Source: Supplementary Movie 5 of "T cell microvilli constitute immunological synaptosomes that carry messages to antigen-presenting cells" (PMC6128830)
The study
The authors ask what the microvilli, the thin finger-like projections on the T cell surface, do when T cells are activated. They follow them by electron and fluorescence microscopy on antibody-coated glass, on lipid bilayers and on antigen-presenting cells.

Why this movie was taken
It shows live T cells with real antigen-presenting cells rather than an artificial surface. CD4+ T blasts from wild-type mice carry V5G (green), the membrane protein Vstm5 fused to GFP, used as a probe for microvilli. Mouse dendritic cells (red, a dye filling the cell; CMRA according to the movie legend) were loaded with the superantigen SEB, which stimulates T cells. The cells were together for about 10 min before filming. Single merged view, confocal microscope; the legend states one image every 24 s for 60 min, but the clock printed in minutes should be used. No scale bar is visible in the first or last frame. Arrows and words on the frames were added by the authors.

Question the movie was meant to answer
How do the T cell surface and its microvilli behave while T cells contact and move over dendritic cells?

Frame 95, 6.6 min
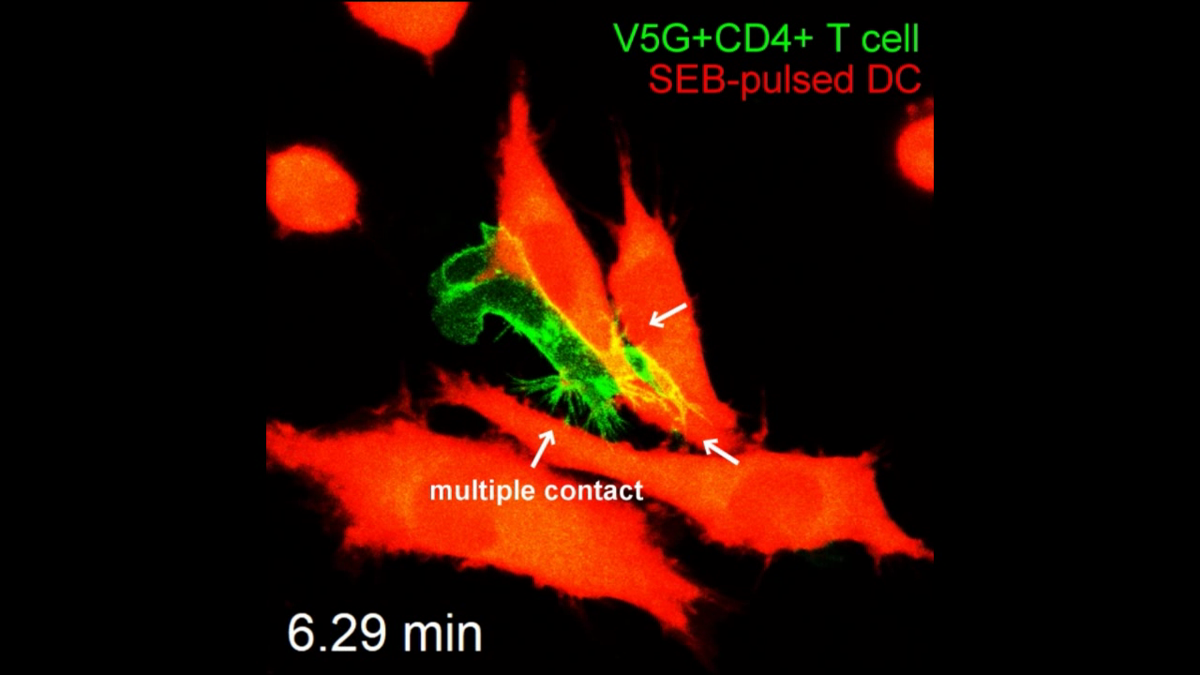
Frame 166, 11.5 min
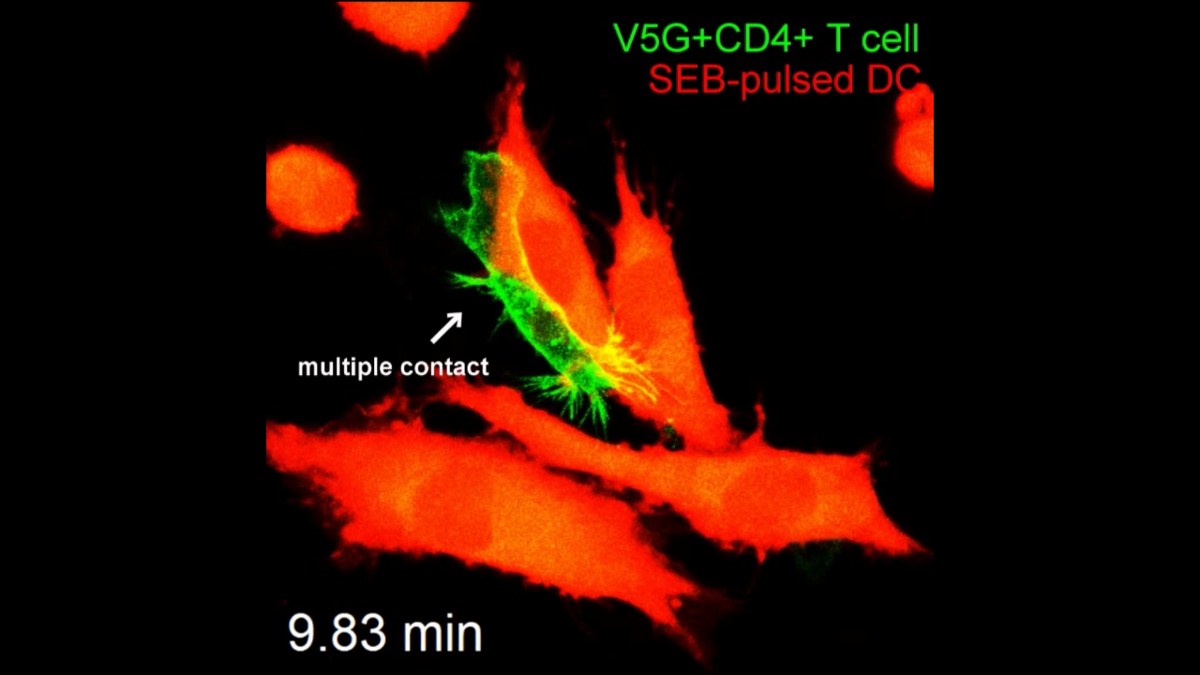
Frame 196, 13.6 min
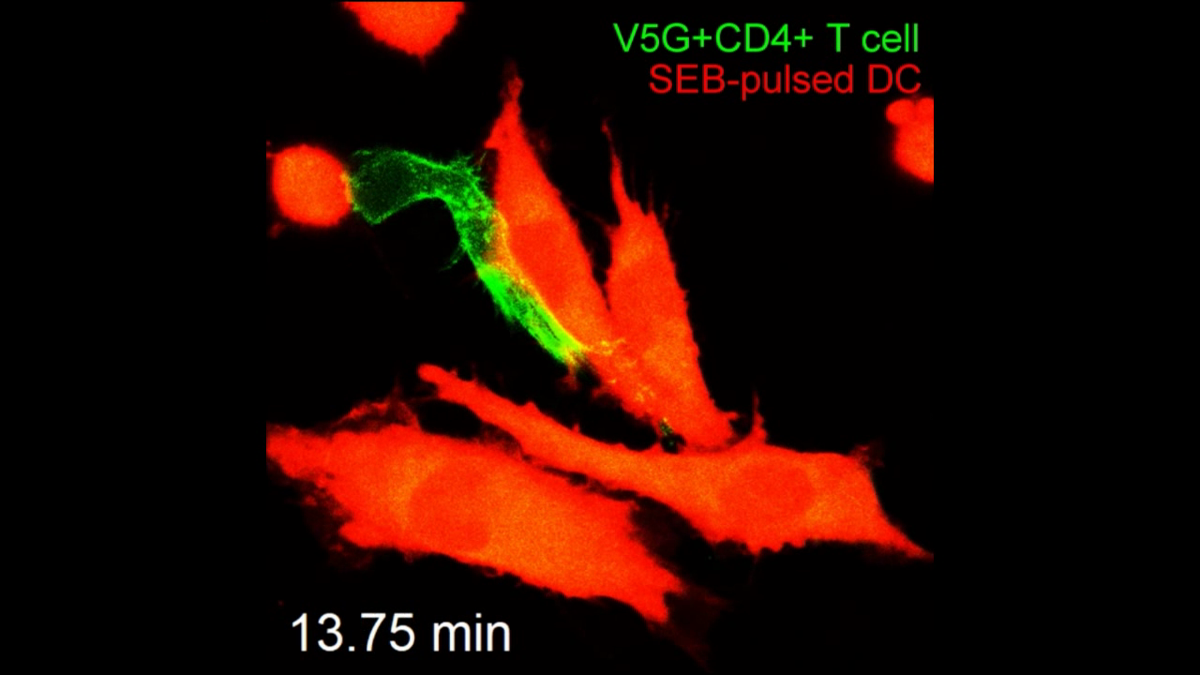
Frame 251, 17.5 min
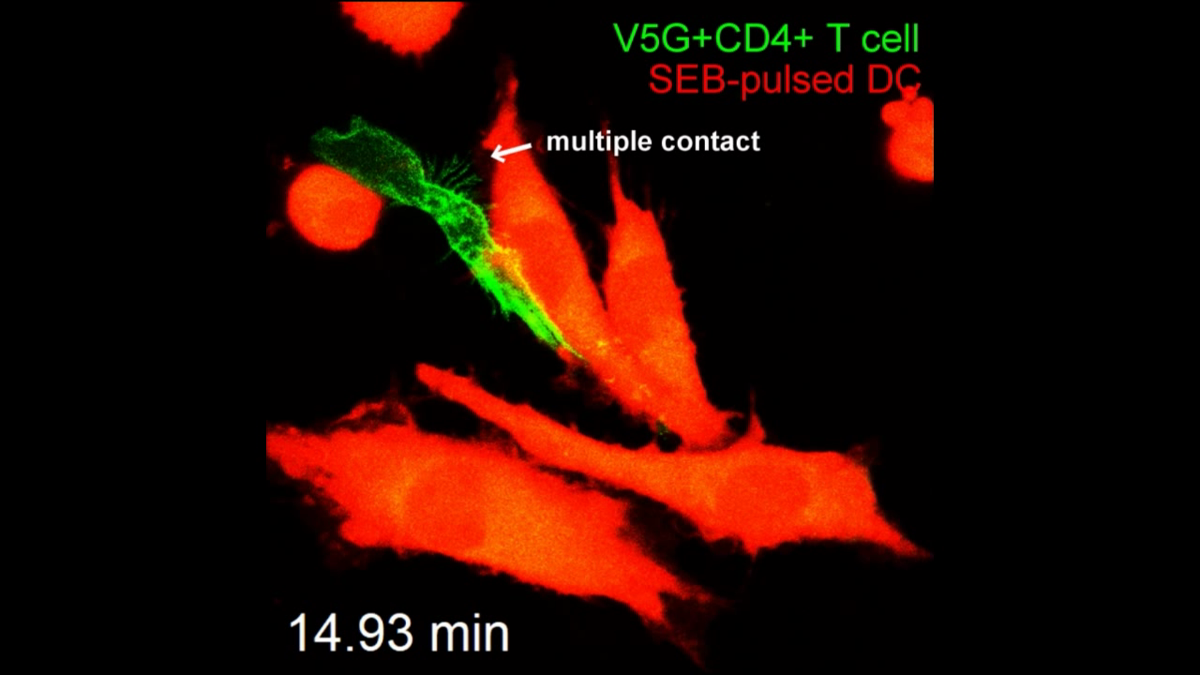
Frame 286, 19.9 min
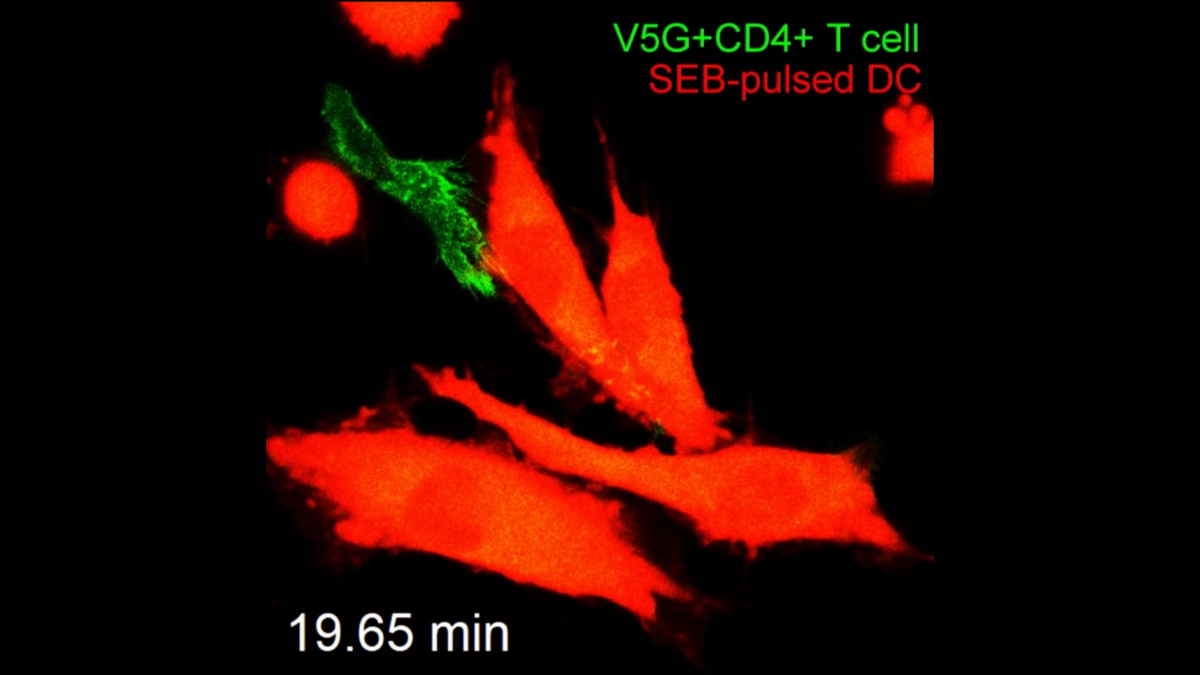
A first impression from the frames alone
Several T cell tethers turn into rows of separate, sometimes curled V5G spots within about a minute. Seen: strands over the dendritic cells are continuous at clock 9.83 to about 11.0 min. By 11.40 to 13.36 min several have become multiple V5G spots and short hooked pieces along their former paths, while the cell rear is only beginning to withdraw. Known: a simple snap leaves mainly one end piece, whereas stretched membrane tubes can pearl or be cut at several points. Inference: the tethers may fragment along their length, by tension-driven pearling or active scission, rather than breaking once. The near-synchrony coincides with the front turning off the left dendritic cell, so a tension step could be the trigger. At this resolution, pieces could also come from different strands.

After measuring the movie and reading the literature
T cell strands leave membrane spots behind
In one filmed T cell pulling away from dendritic cells, the far ends of its thin strands stayed behind as small groups of membrane pieces, a break-up of the kind the authors already report in this study.

What cannot be tested comes first. Single strands cannot be followed through their break at 24 s per image, and tension, actin and scission proteins are not shown. The number of cuts per strand and their cause therefore stay open. Everything below is one bundle on one T cell.

The T cell is held to two dendritic cells by thin, V5G-bright strands at its rear. The first reader saw these turn into rows of spots within a minute. The change is real: three to five ridges cross the bundle up to 11.00 min, two at 11.40 and none at 11.79, and separate, partly hooked pieces then persist for minutes. It is not a general fade or focus shift: the stretch nearer the cell loses nearly all its signal (79.0 to 5.1) while an already detached distal group and the sharpness of the dendritic cell edges hold steady.

The description needs narrowing. The pieces lie at the former strand ends, not in rows along the strands. They are left one group after another: distal by 9.43 min, middle at 11.4-11.8, proximal after about 13. Knots are already present on or at strand ends before separation. The rear is in its fastest retreat, not just starting. How many pieces there are depends on the method: three to five intensity peaks, but mostly one to three connected pieces. The group also dims later.

The simplest reading is that adhered strand ends were left behind while the rest went with the cell; recoil is inferred. Several cuts per strand are not excluded. Body movement speeds up as the middle group forms, but the earlier distal group and the later sweep of the front speak against one tension step caused by turning.

Movies 6 and 4 show pieces left from strands, judged by eye; a detached strand in Movie 4 stays whole for many frames. No opened movie is a negative control.

The source paper already makes the main point. It names this movie as showing particles coming from microvillar tails, and shows V5G strands fragmenting during and after disconnection on a bilayer, beaded forms by SEM, and long tails and rods after Vps4 or Arrdc1 knockdown. The laboratory's review repeats it. Pearling after a tension jump is known in a biomimetic tube system. Left over is only the order and timing of release in one cell on dendritic cells, so the score is low. Fast volumes with a second membrane dye would settle cuts per strand.

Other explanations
(1) Cutting at several sites per strand by the Arrdc1/TSG101/Vps4 complex, about 0.18. For: Fig. 5a,b and Fig. 7f,g. Against: here the pieces sit at the ends, not along the length; not perturbed in this movie.
(2) Pearling from a tension step, about 0.07. For: body centroid and rear speed up at 11.0-11.4 min, with the break-up; tension jumps pearl membrane tubes in vitro (PMC9950420). Against: no regular beading measured; the distal group separated about 2 min before; the leftward sweep of the front begins about 12.2 min, after the pieces. Tension was not measured.
(3) Focus change or thin dim membrane still linking pieces, about 0.08. A whole-field focus change or fade is disfavoured; local movement of strands out of the plane and links below detection remain possible.
(4) Noise or red bleed-through, under 0.02: contrast exceeds control texture through 14.15 min and pieces persist.

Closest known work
PMC6128830 (source, opened) is the nearest: same strands, same probe, fragmentation by bilayer time-lapse, SEM and knockdown. What is left is only the order and timing of release in one cell on DCs. PMC6682677 (opened): review from the same laboratory, microvilli separated by trogocytosis then fragmented by budding complexes. PMC9950420 (opened): abrupt tension rise makes pearling-type swellings on membrane tubes; different system. Not opened, abstracts only: PMC10205730 (trogocytic molting and enzymatic vesiculation of T cell microvilli), PMC7018976 (modelling beaded nanotubes).

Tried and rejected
Spots along whole strands: rejected, they lie at the ends. Synchrony of all groups: rejected. Front turning as trigger: its leftward sweep follows the pieces, though overall body movement speeds up at the same time. General focus change or bleaching: disfavoured. Absolute peak or piece counts: not dependable, low-threshold peaks also found in control texture and component counts change with threshold. Searches on pearling, nanotubes and T cell migrasomes gave nothing closer than the source.

